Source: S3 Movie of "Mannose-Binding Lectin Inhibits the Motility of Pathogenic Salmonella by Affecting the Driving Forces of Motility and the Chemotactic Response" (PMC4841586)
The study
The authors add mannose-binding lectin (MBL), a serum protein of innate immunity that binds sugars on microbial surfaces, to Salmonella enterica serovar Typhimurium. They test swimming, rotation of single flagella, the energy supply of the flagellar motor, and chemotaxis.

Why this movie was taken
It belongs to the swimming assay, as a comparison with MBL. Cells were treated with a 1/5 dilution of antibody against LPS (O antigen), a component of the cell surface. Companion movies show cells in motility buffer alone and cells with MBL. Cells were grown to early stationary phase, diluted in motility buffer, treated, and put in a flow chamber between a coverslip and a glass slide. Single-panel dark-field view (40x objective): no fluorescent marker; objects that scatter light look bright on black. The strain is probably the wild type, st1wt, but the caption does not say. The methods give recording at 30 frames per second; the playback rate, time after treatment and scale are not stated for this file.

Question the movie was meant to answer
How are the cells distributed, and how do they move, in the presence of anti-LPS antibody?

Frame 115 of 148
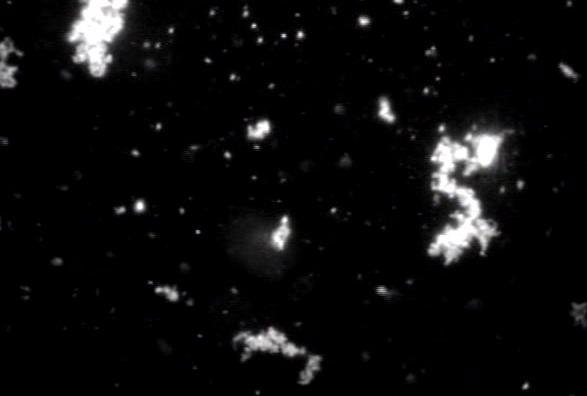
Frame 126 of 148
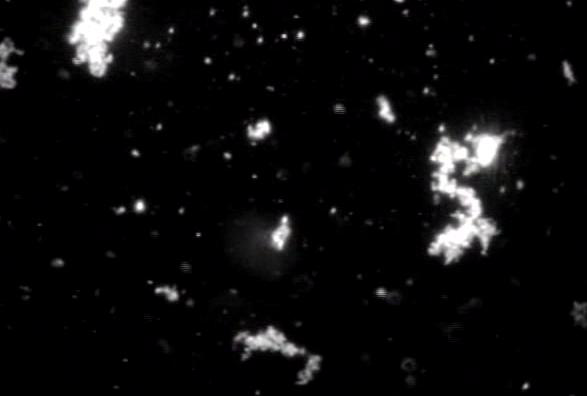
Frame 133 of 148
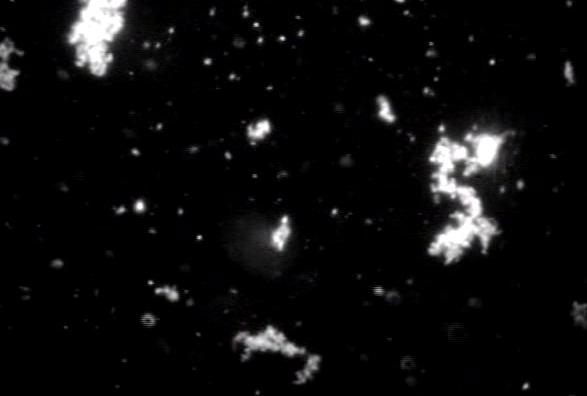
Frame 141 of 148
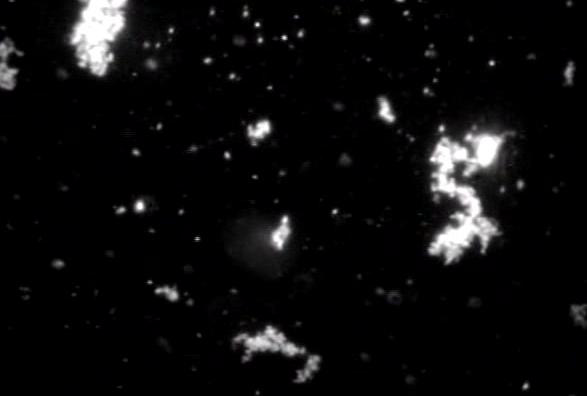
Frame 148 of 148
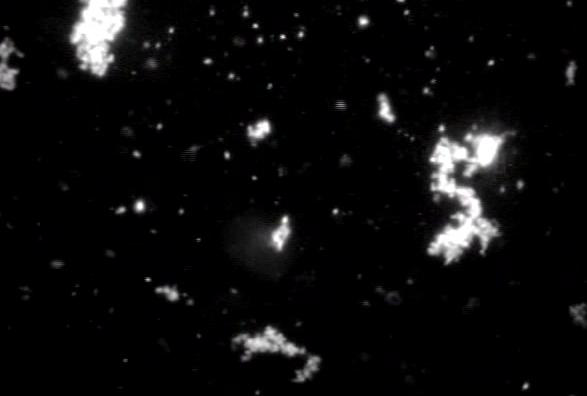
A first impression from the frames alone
A multi-cell group may turn faster than thermal motion allows. Seen: after slow tilting one way, the group swings back by about 30, 12 and 15 degrees in three successive intervals, nearly 60 degrees in 26 frames, without leaving its place. Inference: the notes use about 4 degrees per sixtieth of a second for a sphere of one micrometre radius; scaled by the square root of time this gives roughly 29 degrees over 26 frames at 30 frames per second. Rotational diffusion falls steeply with length, so a longer group should turn less. Unbundled flagella on member cells could still exert torque, making this the best candidate for surviving motor activity. The notes called it probably thermal without this size argument. Caveats: scale and playback rate are not stated, this is the largest swing picked from the movie, and out-of-plane tilt can exaggerate the apparent angle.

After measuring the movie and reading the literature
One antibody-clumped Salmonella group turns unlike thermal jostling
In one movie of Salmonella clumped by antibody, a single small clump turns steadily one way and then back, each time for over a second, more persistently than random thermal jostling should allow; what drives it was not tested.

The test that would settle the cause, turning of clumps with paralysed motors, is not available. What follows rests on one clump and two swings.

Salmonella in this movie were given a high dose of anti-O antibody, which the paper scores as completely agglutinated with no swimming. At the right edge a small elongated clump turns in place. Following its axis through 148 frames confirms the first reader's numbers: about -31, -11 and -16 degrees, 58 degrees between frames 115 and 141. This belongs to a larger motion: about 44 degrees one way until frame 103, then 68 degrees back. Its shape and length hold, so it is a real rotation, mainly in-plane.

The first reader's argument, comparing a selected swing with a typical thermal value for a sphere, is weak. By size alone the swings can be thermal if the clump is small enough. Scale and timing are uncertain, and my calibration from swimmers disagreed with the published speed.

The scale-free evidence is memory. Thermal turning should not remember its direction from frame to frame. Over the whole trace the mean squared angle rises 220-fold in 26 frames instead of 26-fold, and Brownian simulations did not reproduce the persistence. The memory is carried by a steady drift in each swing, with none left inside a swing, so the sample is effectively two events. The clump stands out from 31 tracked elongated or large objects. Small mobile particles diffuse normally: 2 of 37 looked persistent, and both were tracking errors. A tethered cell with a running motor scores 0.47 on the same measure, but the second tethered-cell movie, sampled too coarsely, scores 0.01, so a low score does not rule out a motor. Video averaging over 8-12 frames is disfavoured but not excluded.

A persistent non-thermal push is therefore likely for this clump. Flagella that still rotate are a plausible source, and that is inference: flagella are invisible, local shear was not mapped, and an out-of-focus swimmer could push it.

The paper does not mention or plot clump rotation in the text read, the keyword passages or the one figure with this condition. Persistent rotation of stuck-together flagellated cells is known for choanoflagellate colonies, with bacterial clumps cited there. For anti-LPS antibody the passages I read describe stopped motility. What remains new is one possible case in an antibody clump, worth repeating with motor-dead cells.

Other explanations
(1) Plain thermal rotation, about 0.15: its size is compatible (max 26-frame turn p 0.01 at 3.2 deg per frame, 0.36 at 4.9); its lack of memory is not. (2) Flow or shear, about 0.2: tracked mobile particles show no common drift (0.2 +/- 0.5 and -0.7 +/- 0.4 px in x) and the stuck neighbour at x 530 y 56 moves under 0.4 px, but a stuck particle cannot report flow and local shear was not mapped. (3) Video averaging, about 0.1: 8-12 frame averaging of faster Brownian motion reaches the same short-lag persistence; it matches the low lag-1 and the lasting lag 12-15 values together in 0-3.5% of runs, and small particles show none. Codec effects on this object alone not excluded. (4) Push by a swimmer, about 0.1: none seen in focus beside it in sampled frames 59-148. These overlap and are judgements, not computed.

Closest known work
Nearest opened: PMC7616083 (passages). Same: flagellated cells stuck together are turned persistently by summed off-centre torques; it notes bacterial clumps rotate, slower with size, citing Schwarz-Linek et al. 2012. Differs: choanoflagellate colonies. Schwarz-Linek 2012 (PMC3306685) could not be opened; known here only by citation and is the nearest bacterial case, with clumping by depletion. Passages also read: PMC10232770 (IgA agglutination of S. Typhimurium needs motility), PMC8154420 (Sal4 IgA said to inhibit Salmonella motility, possibly by depolarisation), PMC5749738 (anti-LPS IgG said to arrest V. cholerae flagellar rotation; sheathed flagellum), PMC7683404 (V. cholerae motility block below agglutinating dose), PMC11500573 (B. subtilis clumps formed by flagellar rotation), PMC11730352 (nothing on clump rotation returned). Left as new: one possible instance in an anti-O antibody clump of Salmonella.

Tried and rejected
My first draft counted persistence in S1/S2 as proof of sensitivity to motors; those objects were not checked by eye, and medians were only -0.001 (S1) and 0.033 (S2) although cells swim there, so that is dropped in favour of S4. The 48-frame track of the clump itself gives only 0.07 after mean subtraction, explained by near-constant drift. The claim of persistent translation is dropped: clump exponent 1.14, reached by 5 of 37 particles including artefacts, though autocorrelation 0.16. The tenfold rotation-to-translation excess is dropped, since a tether gives the same. Flicker search found no clear periodic motor signal in S3. Scale check failed: S1 swimmers give about 8 um/s under the assumed scale and 30 frames/s against 33 um/s published, so absolute thermal values are soft. Straight fast tracks: 6 of 481 in S3, 116 of 348 in S1, 101 of 305 in S2; the S3 six were not checked by eye. S1 and S2 start with three repeated frames; S3 does not. Right-edge clump at x 578 y 310 is truncated, noisy and gave -0.08.

